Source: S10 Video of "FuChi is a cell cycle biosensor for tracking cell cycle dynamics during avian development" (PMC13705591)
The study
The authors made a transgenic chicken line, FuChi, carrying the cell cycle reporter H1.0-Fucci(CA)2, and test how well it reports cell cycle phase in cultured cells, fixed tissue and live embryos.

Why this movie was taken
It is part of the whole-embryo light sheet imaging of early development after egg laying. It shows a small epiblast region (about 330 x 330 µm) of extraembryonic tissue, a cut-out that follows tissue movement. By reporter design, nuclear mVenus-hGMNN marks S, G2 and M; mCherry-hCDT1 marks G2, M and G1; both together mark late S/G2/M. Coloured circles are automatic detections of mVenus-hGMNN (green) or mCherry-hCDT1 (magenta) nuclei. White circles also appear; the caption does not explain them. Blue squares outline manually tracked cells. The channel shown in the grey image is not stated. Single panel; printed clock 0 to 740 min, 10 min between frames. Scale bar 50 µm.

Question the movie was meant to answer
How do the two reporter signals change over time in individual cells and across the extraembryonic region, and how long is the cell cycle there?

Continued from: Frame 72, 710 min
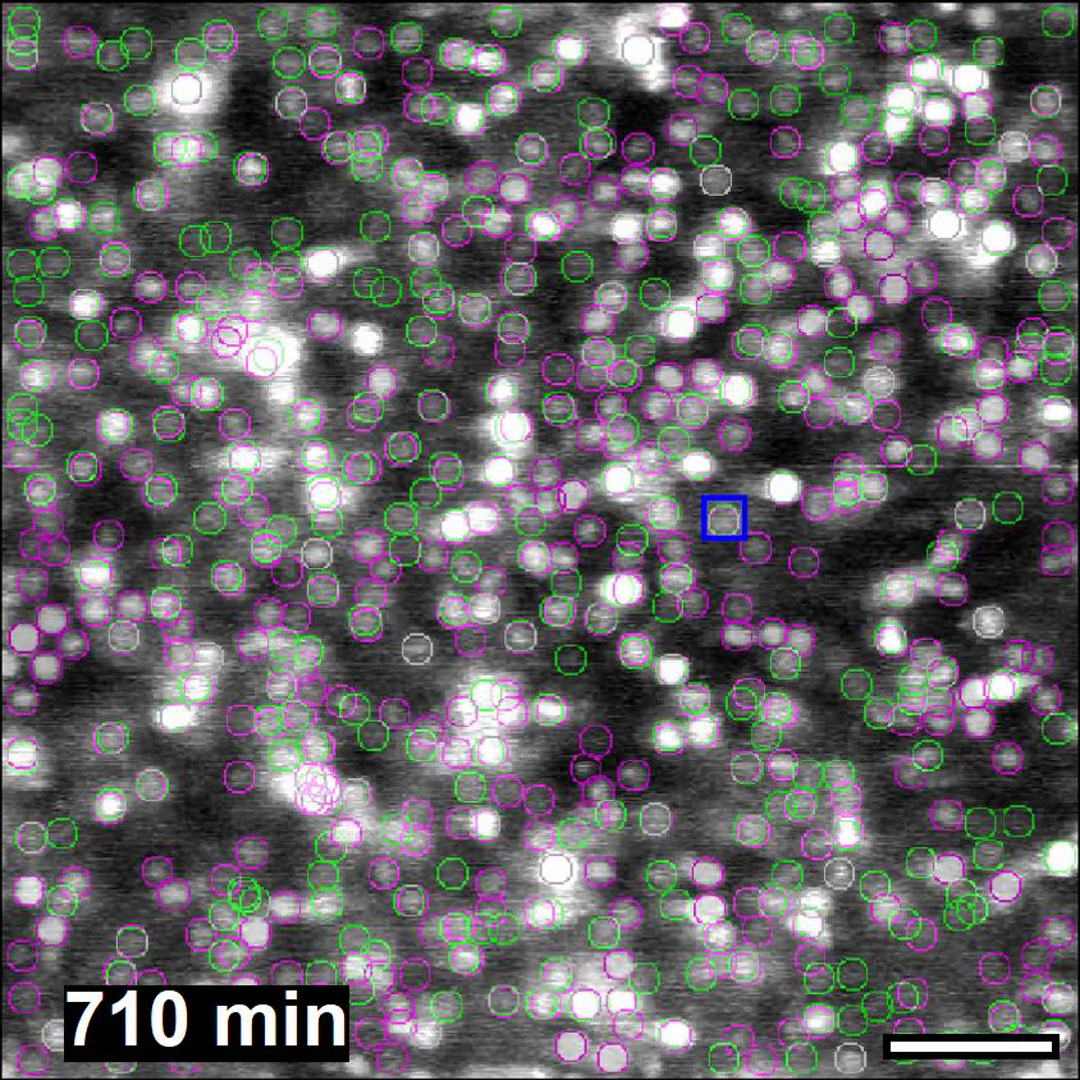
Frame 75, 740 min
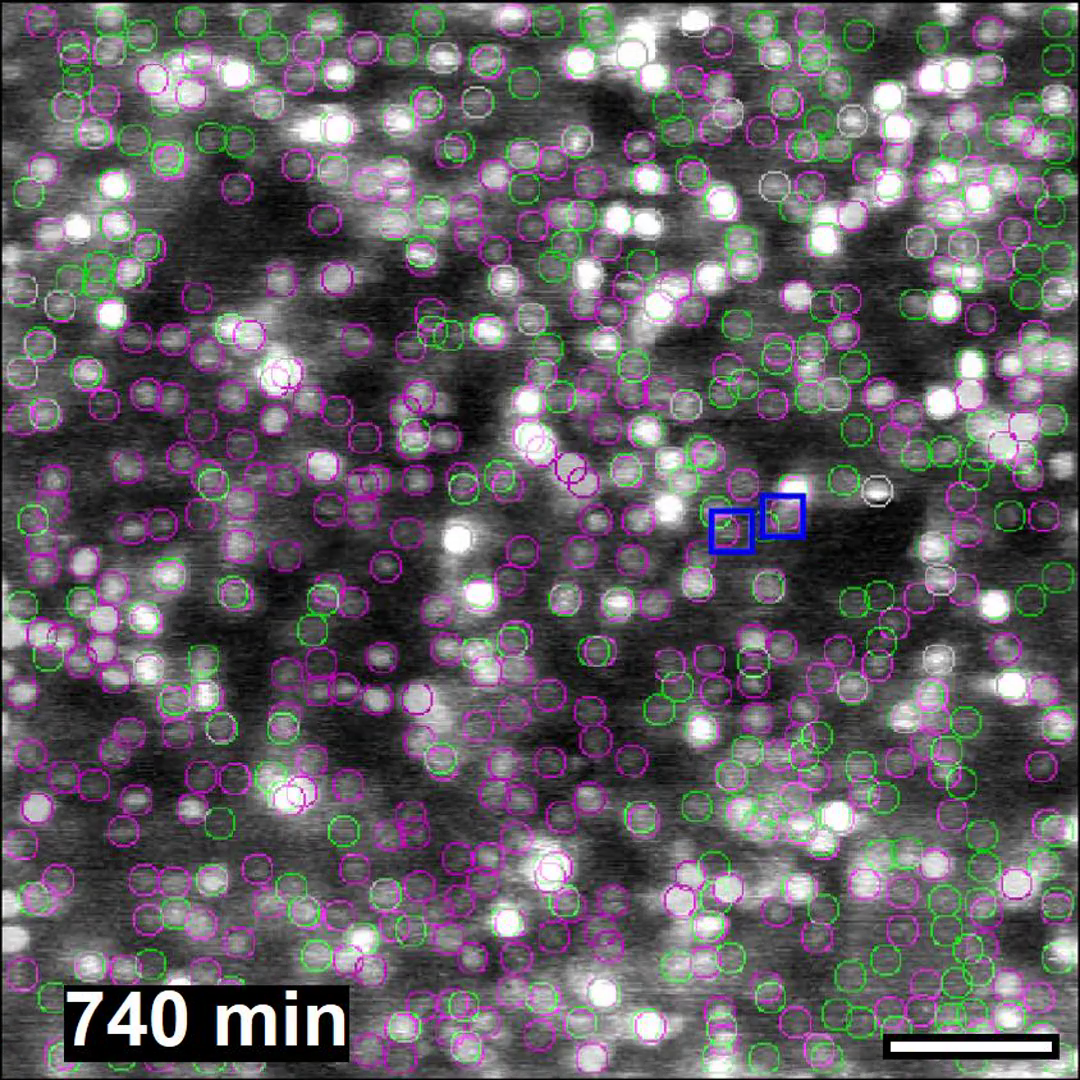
The last tracked lineage completes its second mitosis. The uppermost daughter, which faded at 710 min, is still one marked cell at 720 min and becomes two daughters about 14 µm apart at 730 min, then about 16 µm apart at 740 min. This confirms that fade as mitotic entry. From daughters first marked at 150 min to daughters at 730 min, the cycle took about 580 min, so the four completed cycles span roughly 550 to 580 min, or 9.2 to 9.7 h, from only three families.

Around and below the earlier centre-left lineage, many cells gather in G1: mCherry-only nuclei roughly double between 640 and 740 min, while mVenus-only nuclei thin to about ten. The first G1 rise in this area began at about 120 to 160 min, so its return nearly one cycle later could reflect partial synchrony carried across generations. The evidence is weak, because G1 cells never became scarce in between and were almost as common at 480 min as in that first rise. Large shifts of nuclei between frames prevent tracing these cells individually, and tissue movement could contribute. Other regions still mix phases.

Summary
The epiblast sheet keeps proliferating while its cells are carried and rearranged together. Reporter turnover follows two ubiquitin ligases: APC/C removes mVenus-hGMNN from late mitosis through G1, and CUL4-Ddb1 removes mCherry-hCDT1 in S phase. At 0 min nearly all detected cells are in S or late S/G2/M. Three tracked cells fade at about 80, 100 and 130 min, probably as their nuclear envelopes break down, and give marked daughters at 100, 120 and 150 min. The daughters' nuclei brighten while mCherry-only, then lose mCherry abruptly between 230 and 300 min, marking probable S-phase entry. Both reporters then go undetected until mVenus appears, intermittently at first, from 330 to 440 min. The four daughters still followed become double-positive at about 580 to 600 min, and each divides again, with new daughters marked at 660 to 730 min. Across the region, mCherry-only G1 cells rise from about ten to well over 200 by 280 min and stay near that level. mVenus-only cells fall to about a third of their starting number by 360 min, then partly recover by 560 min.

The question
The movie answers this clearly for tracked cells and partly for the region. Daughters pass from mCherry alone (G1, about 2 to 2.5 h; 100 to 300 min), through a reporter-poor gap, to mVenus alone, then both (for about 60 to 110 min), before dividing (660 to 730 min). Four completed cycles take 550 to 580 min, about 9.2 to 9.7 h, leaving roughly 7 h for S/G2/M. They come from only three families in one embryo, with ten-minute sampling. Across the sheet, an almost G1-free start relaxes within half a cycle into a lasting mix of phases, with divisions still clustered locally over tens of minutes. Regional counts are approximate, and rising haze late in the movie may affect detection. The grey channel is unstated; mCherry-only nuclei stop at a lower brightness ceiling than double-positive nuclei, so it probably adds both reporters, with mCherry the stronger.

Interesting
1. G1 cells are scarce at 0 min, although G1 takes about a quarter of the later cycle, so a steady asynchronous population should contain many. The companion movie of an embryonic region shows the same early scarcity and rise. The cells may be resuming the cycle together after laying: eggs stored at 12 °C arrest blastoderm cells at G2/M through WEE1 (PMC9033001), though many cells here are in S and this egg's storage is unknown. Moderate confidence: weak mCherry or detection could contribute. EdU and DNA content in fixed embryos, staged from laying, would test it. The dip and recovery of mVenus-only cells suggests that partial synchrony lasts most of a cycle; a second G1 wave is not established.

2. Daughters carry neither detectable reporter for roughly 90 to 200 min after mCherry loss. mVenus probably builds up slowly in early S, so reporter counts would underestimate S phase. With a related reporter, loss of the Cdt1 fragment marks S-phase onset and the geminin fragment can lag (PMC11564245). The gap is well supported here, its cause less so. EdU pulses or live PCNA imaging would locate S-phase onset.

3. Sister spacing changes in both directions. The centre-left sisters stay 9 to 14 µm apart in G1 and early S, widen to about 20 µm at 320 to 360 min and then range from about 17 to 25 µm. The uppermost sisters widen to about 21 µm by 280 min, then close to 12 µm by 400 min. Neighbour exchange or local strain could do this. Low confidence: only two pairs, and dark cells' positions rest on manual marks. Membrane labelling with tissue-strain maps, with and without division blocked, would test it.

